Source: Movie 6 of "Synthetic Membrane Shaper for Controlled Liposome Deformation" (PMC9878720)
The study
The authors make cell-free synthetic liposomes by letting lipid-coated water droplets sink through an oil/water interface into a hyperosmotic solution. They add DNA nanostars and cholesterol-linked DNA oligos that attach to the membrane, and study the liposome shapes and the binding of proteins to them. There are no living cells.

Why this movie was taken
It is a photobleaching (FRAP) test on a liposome with two adjoining lobes, which the authors call a dumbbell, prepared with nanostars and cholesterol oligos in the outer solution. Lipid fluorescence is shown, presumably the yellow signal (rhodamine-labelled lipid is listed in the methods). One lobe is bleached with a 491 nm laser; which lobe and at which frame are not stated. Single panel, one spinning-disk confocal plane, 60× objective, 1 image/s, 40 frames. No clock or scale bar is printed; other material near the pair is not identified.

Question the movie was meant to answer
After one lobe is bleached, how does lipid fluorescence in each of the two lobes behave over time, and what does that say about whether their membranes are connected?

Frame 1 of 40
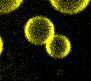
The two adjoining lobes are synthetic lipid compartments, each bounded by a membrane carrying fluorescent lipid, presumably the rhodamine-labelled one, around an aqueous lumen. DNA nanostars and cholesterol-linked oligos were added outside; the cholesterol inserts into the outer leaflet and holds DNA on the membrane, where it can favour bending. In fluid bilayers, lipids typically diffuse at around a few square micrometres per second, so a continuous membrane mixes its lipids, though a narrow neck slows exchange.

The experiment will destroy the dye in one lobe. If the membranes are joined, intact lipids should flow in, so the bleached lobe recovers while its partner dims. If the lobes are merely stuck together, the bleached one should stay dark and its partner bright.

Both lobes still carry strong label around their rims, with no sign yet that either has been bleached. The membrane is brightest where they meet, and a labelled wall crosses the junction, so no wide opening joins the lumens in this plane. Two apposed bilayers could explain this, but a narrow or out-of-plane neck remains possible. The weaker rim at the top and bottom of the larger lobe may reflect dye orientation under polarized excitation rather than lipid domains. Neighbouring liposomes offer a reference for general fading.

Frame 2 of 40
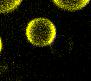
The smaller lobe has now been bleached: its lipid dye has been destroyed, while the larger lobe and the neighbouring liposomes keep most of theirs, which rules out general fading. Only a very faint trace of rim remains on the smaller lobe's far side, so its membrane is probably still in place but nearly non-fluorescent.

The larger lobe keeps a labelled membrane all the way round, including where it faced its partner. The extra-bright, thick band at the contact has thinned to something like the rest of its rim. This favours the earlier reading of two apposed bilayers, with one now dark and the other intact.

Lipids moving freely through a wide neck would probably leave a dim zone beside the junction or a bright front entering the bleached lobe, and neither is visible. A narrow neck could still pass lipid slowly, so one post-bleach image cannot settle whether the membranes are joined.

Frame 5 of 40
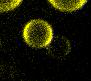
The bleached lobe is starting to regain fluorescent lipid. Its far-side rim, barely traceable just after the bleach, strengthens over these three seconds into a faint but recognizable arc, and label also appears along its flank beside the junction. The bilayer therefore survived the bleach, and intact dye is probably moving into it.

This weakens my earlier leaning toward two separate, apposed bilayers and makes a narrow lipid-conducting neck more plausible. Both sides of the lobe brighten with no clear front spreading from the junction, as expected if entry through a neck is slow compared with mixing around the small lobe. Unbleached lipid above or below the plane, partial dye reversal or a focus shift could also contribute to so weak a signal.

The larger lobe remains much brighter, and any loss from it is not yet distinguishable from flicker or general fading. Continued recovery with matching donor loss would make the case for connection.

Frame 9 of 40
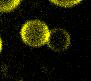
The bleached lobe keeps regaining intact lipid dye. Its membrane, only a broken arc four seconds ago, can now be traced around most of its outline, including the side that was nearly dark. The gain is gradual and spread around the rim, and it persists from second to second, so flicker is an unlikely cause. It fits slow delivery through a narrow neck followed by faster mixing around the small lobe. Fresh lipid from above or below the plane remains possible, although that reserve should be used up quickly in a lobe this small.

The pair also turns together, the small lobe swinging around its partner without separating. That shows a firm attachment, but adhesion alone could hold them as well as a neck. Label at the edge of the contact now seems to run from one rim into the other, though blur could bridge two touching membranes.

The larger lobe looks slightly dimmer and hazier, but a focus change or general fading could do this, so donor loss is unproven.

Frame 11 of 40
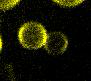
The bleached lobe probably holds a little more intact lipid dye than two seconds ago. Its far-side membrane, still grainy a second ago, is now a continuous arc, although much dimmer than the donor's rim. This stretch lies farthest from the junction, so glare from the bright lobe cannot explain it, and lipid that entered through a neck must already have spread around the small lobe. Its upper and lower rims stay weak, matching the weaker top and bottom of the larger lobe. That pattern fits dye orientation under polarized excitation better than uneven delivery.

The larger lobe's rim has sharpened again and its interior looks less hazy, so the dimming I noted earlier was probably defocus, not donor loss. The same refocusing could account for part of the arc's brightening. The lobes drift together with their contact intact, and faint label still bridges its lower edge. A narrow neck remains the favoured reading, but matching donor loss has not been shown.

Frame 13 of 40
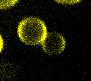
The bleached lobe goes on taking up intact lipid dye, reaching nearly half the larger lobe's brightness about 11 seconds after the bleach. The most visible change is its near flank below the contact, faint two seconds ago, which strengthens over both of the last frames and now runs without a visible gap into the donor's rim.

This flank need not be the entry point. The pair has turned by roughly twelve degrees, which brings the flank's membrane to face more sideways, the direction in which every rim here is brightest. Once that preference is allowed for, the flank and the far arc carry similar dye. This is what fast mixing inside the small lobe should give, with entry through a small neck setting the pace. Blur between touching bilayers could also mimic the continuous strand, so it does not locate a neck.

The donor stays much brighter, and any loss over these two seconds is too small to see. Its brightest stretches still face sideways although the pair has rotated, which favours dye orientation over lipid domains fixed in the membrane.

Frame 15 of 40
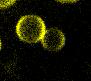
Intact lipid dye has spread evenly through the bleached lobe's membrane, and the junction still limits how fast more arrives. Its flank beside the contact and its far arc are now similarly bright, with weak label completing the lower rim between them. Both bright stretches face sideways, so dye orientation favours both, and the weaker lower rim fits the same explanation. Their similarity fits slow entry followed by rapid mixing.

The bridge at the lower edge of the contact has persisted for three seconds while the pair rocked by several degrees, so it is unlikely to be noise, though blurred contact remains possible. A bright wall still separates the lumens, leaving room only for a small or out-of-plane neck.

The lobe as a whole still gains a little over these two seconds and reaches about half the donor's brightness. The donor changes too little in this interval to show a loss, so connection is favoured but unproven.

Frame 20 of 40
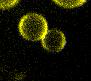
The bleached lobe has gained more intact lipid dye, so delivery from outside its own membrane is still going on about 18 seconds after the bleach. It now holds close to two thirds of the donor's brightness, and its outline is nearly complete. A reserve of unbleached lipid above or below the plane would probably have mixed through so small a lobe well before this, so continued gain favours a narrow neck fed by the larger lobe.

The larger lobe is now roughly a seventh dimmer than just after the bleach, while the neighbouring liposome in view has kept its brightness. That is the first sign of dye leaving the donor rather than fading everywhere. Judging by the lobes' sizes, complete mixing should cost it somewhat over a third of its dye, so a loss of this size fits exchange still under way.

A hemifused contact, joining only the outer leaflets, could pass lipid too. With dye shared equally between leaflets it should stall when the small lobe reaches about 40% of the donor's level, which has now been passed.

The pair swings by roughly nine degrees with its contact and lower bridge intact. A bright wall still separates the lumens, so any neck remains small or out of plane.

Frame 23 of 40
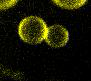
The bleached lobe keeps the dye it has regained and gains only slightly more over these three seconds, to roughly 70% of the donor's level. Mixing is therefore incomplete but slowing, as expected when two connected membranes approach the same dye density. The donor has dimmed by about a sixth since the bleach with its unbleached neighbour steady, which fits slow transfer.

The pair swings faster, by nearly 20 degrees, with the lobes keeping the same separation, so the attachment holds as a unit. The bleached lobe's strongest label stays on the sideways-facing far rim, while its flank below the contact weakens as it turns away from that direction. This strengthens the dye-orientation reading and makes the flank's brightness a poor measure of delivery.

The contact wall has become a thick, bright patch, stronger than the donor's opposite rim, as it was before bleaching. Fresh dye in the small lobe's apposed membrane could be adding to the donor's signal there. The wall has also turned more sideways, so orientation could contribute, and the patch does not by itself reveal a neck.

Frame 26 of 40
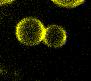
The bleached lobe holds its regained lipid dye, with no net gain over these three seconds. Its far arc looks patchy and then firms into a continuous band, but its total label is unchanged, so this is flicker or focus rather than a burst of delivery. The lobe stays at about 70% of the donor's level, with its upper and lower rims faint. The pair's rotation has slowed to a few degrees.

The thick, bright contact persists throughout. Orientation alone should not make it so bright, because the donor's opposite rim faces along nearly the same axis. Two apposed membranes, the small lobe's now carrying dye again, fit better, although tilt or blur could add to the signal.

The donor is now nearly a fifth dimmer than just after the bleach, while the unbleached neighbour is not. Gain in one lobe and loss in the other is the pattern a lipid-conducting neck predicts. Dye recovering by itself in the small lobe would not drain its partner.

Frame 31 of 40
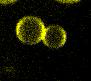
The bleached lobe creeps upward by a few percent over these five seconds, to about three quarters of the donor's level. Its far arc stays labelled yet weaker than the donor's outer rim. Exchange through a neck should slow as the two membranes approach the same dye density, and the much slower gain than in the first ten seconds after the bleach fits that. The donor stays roughly a fifth below its brightness just after the bleach.

The pair rocks rather than turning steadily: the small lobe swings by roughly eight degrees, then returns slightly past its starting angle, with its spacing from the donor unchanged. This looks like Brownian motion or gentle flow acting on a firmly joined unit. The small lobe's free flank below the contact fades on the first swing and strengthens on the return, when it faces more sideways. That reversibility favours dye orientation over a pulse of incoming lipid.

The thick, bright contact survives both swings, consistent with two labelled membranes side by side, so any neck probably occupies only a small part of it.

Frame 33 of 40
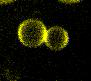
The bleached lobe holds on to its regained lipid dye, with at most a very small gain over these two seconds. Its far arc brightens for a second and then returns to about its former strength, still below the donor's outer rim, so that change is flicker rather than delivery. The donor shows no clear change in this interval but remains about a fifth dimmer than just after the bleach.

The pair tips by roughly six degrees and partly returns, with the lobes keeping their spacing. The small lobe's flank below the contact weakens and recovers in step, again as expected from dye orientation.

The lobe as a whole now stands near 80% of the donor. A hemifused contact with dye shared equally between leaflets should cap it near 40% while leaving the donor at about 80% of its starting level, so the small lobe is too bright for that. Hemifused liposome pairs do exchange lipid after bleaching (PMC5374201), so it is the extent of recovery that argues for both leaflets being joined. Dye confined mostly to the outer leaflet would weaken the argument. Lipid exchange would not by itself prove that the lumens connect.

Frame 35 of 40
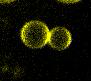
The bleached lobe keeps its regained lipid dye and creeps slightly closer to its partner, to about 85% of the donor's level. Its far arc stays labelled through both seconds and now looks nearly as bright as the donor's outer rim. Part of that match is flicker, because the donor's rim, strong a second ago, turns grainy and weaker in this last image. Beneath the flicker, the donor as a whole is about a quarter dimmer than just after the bleach.

Hemifusion with dye shared equally between leaflets is unlikely at this level, because the inner leaflets would have stayed dark and held the small lobe well under half the donor. Little of the donor's rim is now at the top of the display range, so saturation should distort the comparison only slightly. Continuity of both leaflets is the better reading.

The pair drifts and tips a few degrees as one unit. Label now also links the rims at the upper edge of the contact, so the lower bridge is not special as a candidate neck; blur where two labelled membranes converge could produce both.

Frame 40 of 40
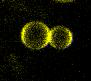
The bleached lobe ends the movie with about 60% of its original lipid dye restored, 38 seconds after the bleach, and at roughly 90% of its partner's level. Its far arc flickers, then finishes as a thick, continuous band close to the donor's outer rim. The two membranes are nearing the same dye density, well beyond what equal-leaflet hemifusion would allow.

The pair only rocks a few degrees, and label still links the rims at both edges of the thick contact wall.

The near-dark lobe recovered gradually and around its whole rim, while the larger lobe lost about a quarter of its post-bleach brightness. Nearly a fifth of that loss had already happened while an unbleached neighbour stayed steady, so it was not general fading; the neighbours have now mostly left the view and cannot vouch for the last seconds. Complete mixing should cost the donor somewhat over a third, so the loss is of the right order. A narrow, lipid-conducting neck is the best reading, and separate adhering bilayers or dye that merely un-bleached would not drain the donor. Lipid fluorescence does not test directly whether the lumens connect.

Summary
The dumbbell is two lipid compartments whose membranes probably join through a narrow neck. The dye-labelled lipids diffuse freely within each bilayer, so intact dye passes from one lobe to the other, while the small connection limits the rate. At 0 s both lobes were equally labelled and met at a bright wall. By 1 s the smaller lobe was bleached to about 7% of its partner, which kept most of its dye. A faint rim reappeared by 4 s, and most of the outline could be traced by 8 s. The small lobe reached about half its partner's brightness by 14 s, two thirds by 19 s and roughly 90% at the end. Its signal rose with a time constant of about 15 s and only crept upward after about 25 s. Dye returned around the whole rim without a visible front, as expected if entry is slow and mixing within the lobe fast. The larger lobe dimmed steadily over the same period. The bright contact had returned by 22 s. The pair rocked back and forth throughout, with nearly constant spacing between lobes.

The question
The movie answers it well for lipid. The smaller lobe lost nearly all its fluorescence (frame 2) and recovered to about 60% of its original level (frames 5, 9, 20 and 40). The larger lobe lost nearly a fifth of its post-bleach brightness by frames 25 to 29, while an unbleached neighbour did not fade, and about a quarter by the end, when the neighbours had mostly left the view. Complete mixing should cost it somewhat over a third. Gain in one lobe with loss in the other favours a continuous membrane over two liposomes merely stuck together, and argues against reversible bleaching as the main cause. Hemifusion with dye shared between leaflets should stall the small lobe near 40% of its partner, so it is unlikely. Brightest rim stretches were saturated early, so the exact amounts are approximate. The movie cannot show whether the lumens connect.

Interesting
First, recovery took tens of seconds yet was even around the rim once dye orientation is allowed for. The neck, not mixing within a lobe, probably sets the rate; I am fairly sure. Diffusion theory makes exit through an abrupt small opening in a membrane depend only logarithmically on its radius, with extra delay from neck length (PMC3365919), so recovery time alone would constrain neck size poorly. Bleaching only part of one lobe would measure diffusion separately.

Second, the contact was bright before bleaching, thinned when one lobe went dark, and brightened again as dye returned. Two apposed membranes beside a small neck could explain this, perhaps held together by nanostars, which is a guess. I am fairly sure of two membranes, less of their cause. Labelled nanostars, z-stacks and preparations without DNA would test it, and bleaching a soluble lumen dye would test for an open pore.

Third, sideways-facing rims stayed brightest, with the larger lobe's bright axis fixed to within a few degrees while the pair turned by about 25 degrees. This points to dye orientation under polarized light rather than lipid domains, and I am fairly sure. Simulations place the ring system of a related dye, rhodamine B, roughly parallel to the bilayer (PMC8876248). Rotating the polarization should move the bright arcs; domains would turn with the membrane.

